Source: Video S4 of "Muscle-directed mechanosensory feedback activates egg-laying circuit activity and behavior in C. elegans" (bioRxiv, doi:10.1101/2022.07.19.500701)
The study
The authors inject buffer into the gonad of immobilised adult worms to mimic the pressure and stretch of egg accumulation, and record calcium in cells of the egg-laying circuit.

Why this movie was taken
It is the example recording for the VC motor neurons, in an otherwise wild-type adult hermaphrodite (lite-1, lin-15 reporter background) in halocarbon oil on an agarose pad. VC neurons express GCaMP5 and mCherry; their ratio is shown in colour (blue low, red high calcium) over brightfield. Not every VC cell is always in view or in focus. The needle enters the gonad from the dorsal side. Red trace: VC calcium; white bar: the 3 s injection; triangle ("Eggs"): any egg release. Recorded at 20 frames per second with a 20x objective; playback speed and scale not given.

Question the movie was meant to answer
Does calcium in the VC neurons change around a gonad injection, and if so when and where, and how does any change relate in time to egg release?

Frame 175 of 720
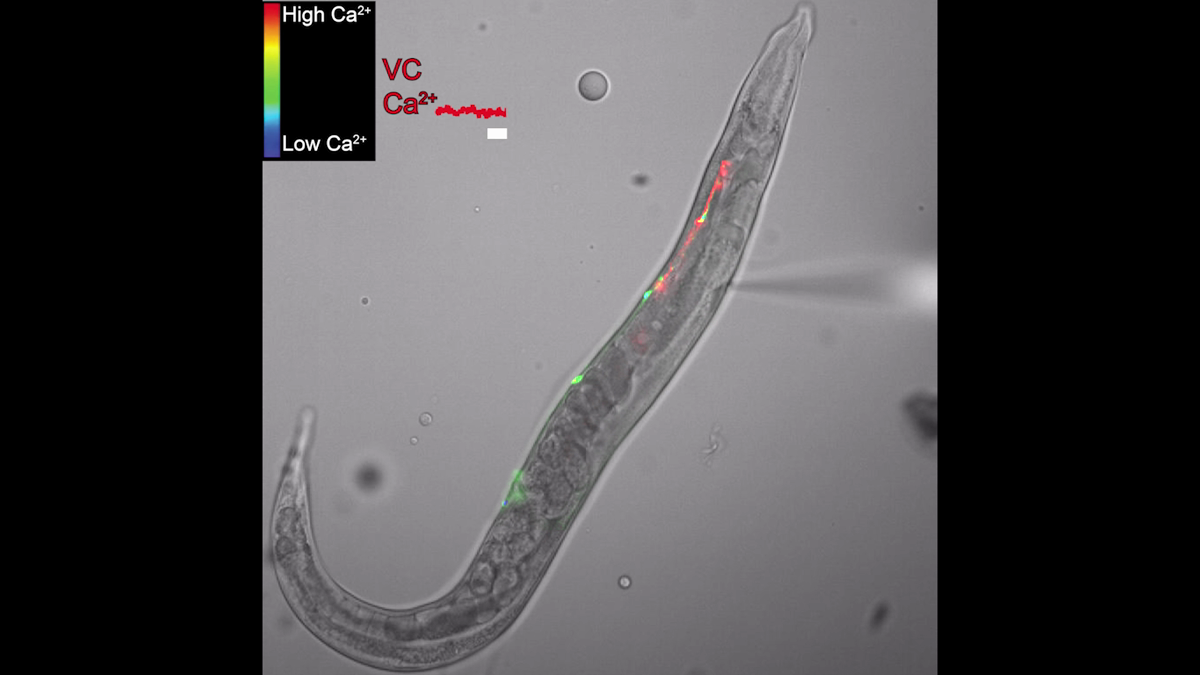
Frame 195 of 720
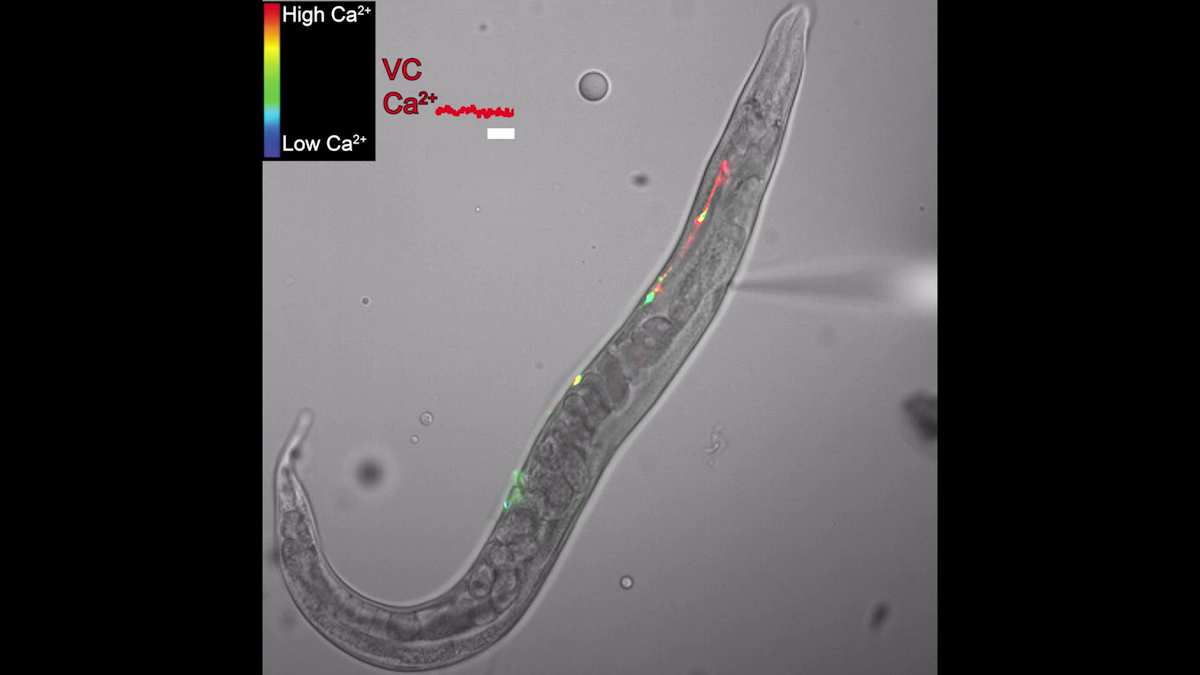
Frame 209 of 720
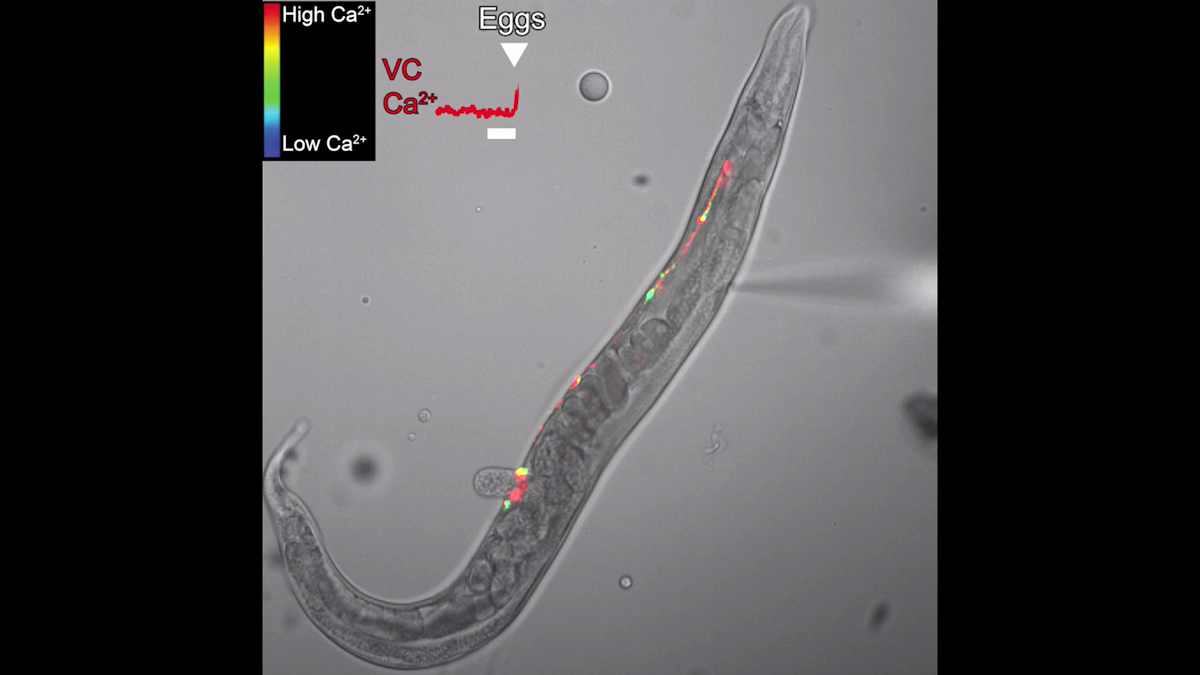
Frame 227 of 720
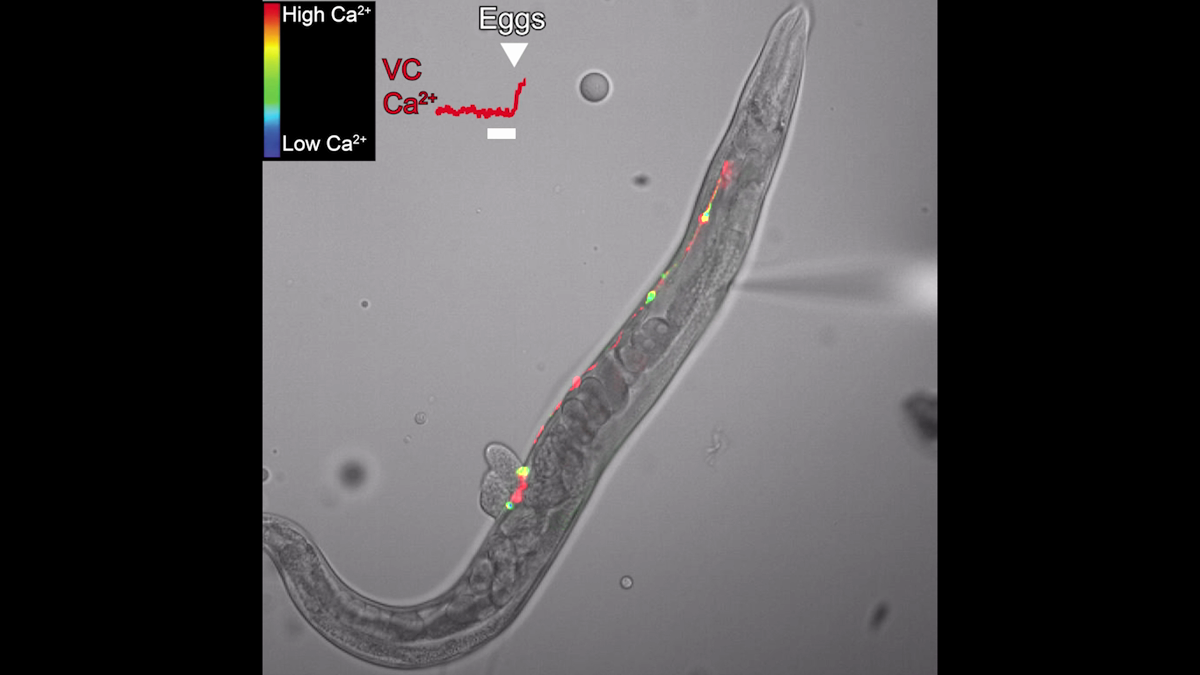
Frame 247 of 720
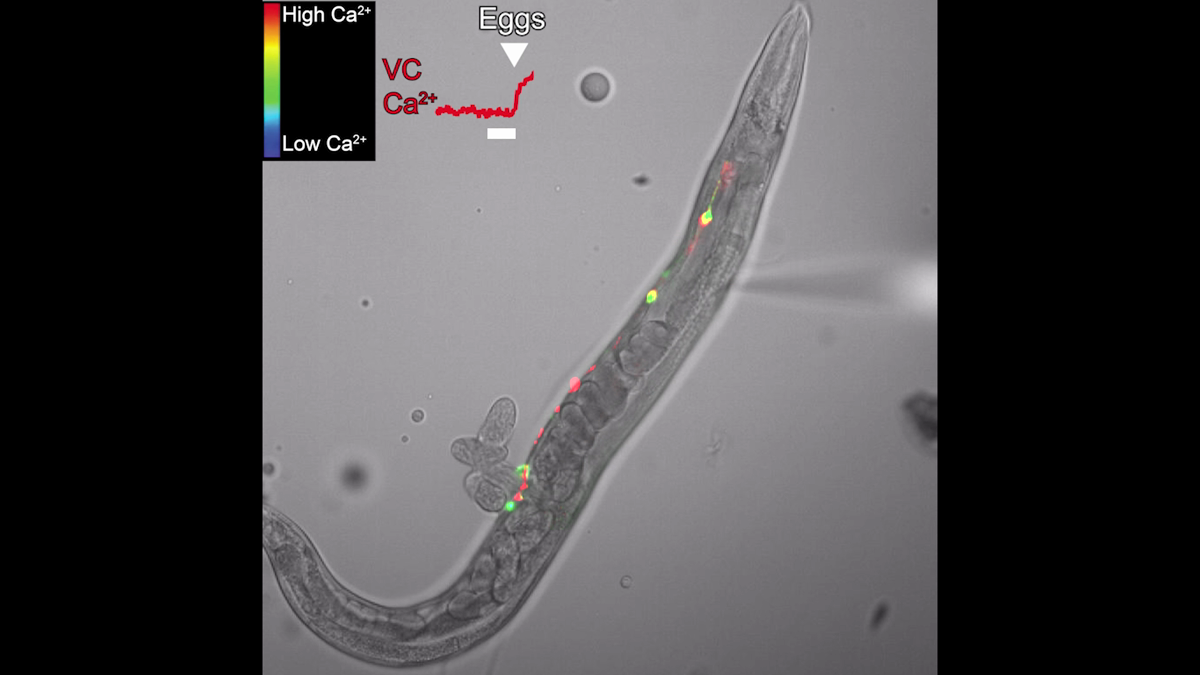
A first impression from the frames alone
Vulval stretch and VC calcium stay high together and relax together after laying has stopped. Seen: the notes record about a quarter more spacing during injection, but the span keeps widening. By eye it reaches about 1.4 times rest at frames 209-299, stays wide well after the last egg, narrows over about frames 390-550, and ends near or slightly below rest (575-719). The calcium trace plateaus and falls over much the same period. The span passes a quarter above rest before the processes fire. Inference: lasting tissue strain, or lasting vulval muscle tone, could explain the seconds-long VC tail without continued egg passage. VC output could also hold the muscles contracted, so direction is open. Focus steps near frames 350-370 and 431-452 affect apparent positions, but the narrowing also shows when similarly focused frames are compared (299 with 452).

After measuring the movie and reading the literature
Vulva stays stretched while its neurons stay active
In one worm injected with fluid, the two neurons flanking the vulva were pulled about 1.4 times further apart for about ten seconds and moved back together shortly before their calcium fell, with part of the calcium signal outlasting the stretch.

What cannot be tested comes first. Only one animal with labelled VC neurons is available, its vulval muscle calcium was not recorded, and nothing here separates cause from consequence. The paper's closest test goes against the strongest form of the claim: in unc-54 worms, whose muscles contract poorly, VC responses are smaller but decay more slowly (Fig 2J). Lasting contraction is therefore not needed for a long VC tail.

What is seen, in 1 of 1 animal, is clear. VC4 and VC5 flank the vulva, so their spacing is a crude gauge of how far it is pulled open. From 25.7 px at rest it widens slightly during injection (1.13x), jumps to 1.39-1.45x at egg release, holds until about frame 400, and is back at rest by about 475-499. The eggs are already out in one clump by about frame 299, so the stretch outlasts laying by about 5 s.

Focus drifts during the fall and correlates with spacing, but frames of equal sharpness give 36.2 px (299) and 26.3 px (459), and a nearby brightfield landmark hardly moves. The final below-rest value is unreliable, because the posterior body blurs.

Spacing changes before calcium in both directions: half-rise 199 against 217, half-fall 439 against 459 for the plotted trace and 477 for a colour index from the vulva alone. The match is incomplete. In the plateau the two are not positively correlated. When spacing is back at rest, calcium is still about half-way up, and about a quarter to a third remains at the end. A neighbouring VC cell stays high throughout, and the published trace averages all VCs.

My reading is that lasting vulval muscle contraction holds the vulva open and that strain contributes to the VC plateau but not to all of its tail. In Movie 6 the control animal's muscles stay shortened, and the calcium-channel-blocked animal's do not, but that is one animal each, and the shortening lasts longer than the stretch seen here. Passive swelling fits poorly, since body area and injected dye stay high as muscle calcium falls (Figs S1I, S2B). VC output as the origin fits poorly too: stretch comes first, and silencing VCs and removing HSNs does not significantly alter muscle decay (Fig 3E).

The link between contraction, VC displacement and VC activity was known from Collins 2016, which I opened. The time course of the held opening and its closure is what I did not find in print; Kopchock 2021 could not be opened. Measuring spacing in the authors' existing wild-type and unc-54 recordings would settle it.

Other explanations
1. Common cause: muscle calcium drives both contraction and a non-mechanical signal to the VCs. For: VC responses persist, reduced, in unc-54; the authors suggest retrograde factors for HSN and uv1. Against: unc-54 lowers VC amplitude. About 35%, compatible with the main reading.
2. VC output holds the muscles contracted. Against: span starts first; without HSNs and with silenced VCs muscle calcium decay is not significantly altered (Fig 3E). As sole cause about 5%. Reinforcement of contraction itself not tested.
3. Passive distension. Against for the plateau: anterior width constant here; body area stays raised while muscle calcium decays (Fig S1I); dye signal keeps rising as muscle calcium falls (Fig S2B). Plausible for the early small widening. About 10% for the plateau.
4. Egg clump propping the vulva open. The clump remains to the end while the span closes. About 7%.
5. Focus, brightness or misassignment. Matched-sharpness frames, landmark and three thresholds argue against it for 131-563; likely matters after 579. About 7%.
6. Calcium tail from slow indicator decay (established knowledge) or from VC cells away from the vulva (a check shows one that stays high). Likely contributes to the residue; says nothing against the span.

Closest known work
Nearest opened: PMC5142809, Collins 2016. Same: vulval muscle twitches and egg-laying contractions displace VC4/VC5, VCs are deformed, and every egg release has a VC transient. Different: behaving worms, and no held opening after laying in the passages read.
Source preprint 10.1101/2022.07.19.500701 (opened): same injections; links VC calcium to contractility; no spacing time course found.
PMC12633729 (opened): contraction opens the vulva, pressure expels eggs; no VC recording in the passages read.
Not openable: Kopchock 2021, PMC8055074, whose title calls the VCs mechanically activated, and Yan 2025, PMC11800740, on uv1 feedback of vulval opening. Either could already contain an opening-versus-calcium time course.
Left as new, in 1 animal: the held spacing after laying, its closure about 0.5-2 s before calcium half-fall, and calcium that outlasts closure.

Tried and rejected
Full joint relaxation: rejected. Moment-to-moment coupling in the plateau: none. First trace extraction was clipped by its window and ended falsely flat; redone in a check. My earlier count of 2 of 2 muscle movies is withdrawn: Movie 1 has no resting baseline above threshold, its blob size shrinks with brightness, and spacing of 15 to 23.7 then 18-19 px cannot show a return to rest. Two-cluster spacing in Movie 6 swapped clusters, so only overall extent is used. Posterior body width failed at the egg clump. The process colour index failed at rest. The tracker does detect a visible case: the main widening and the brief dip at 349. Correlations within one slow event in one animal are not independent evidence.

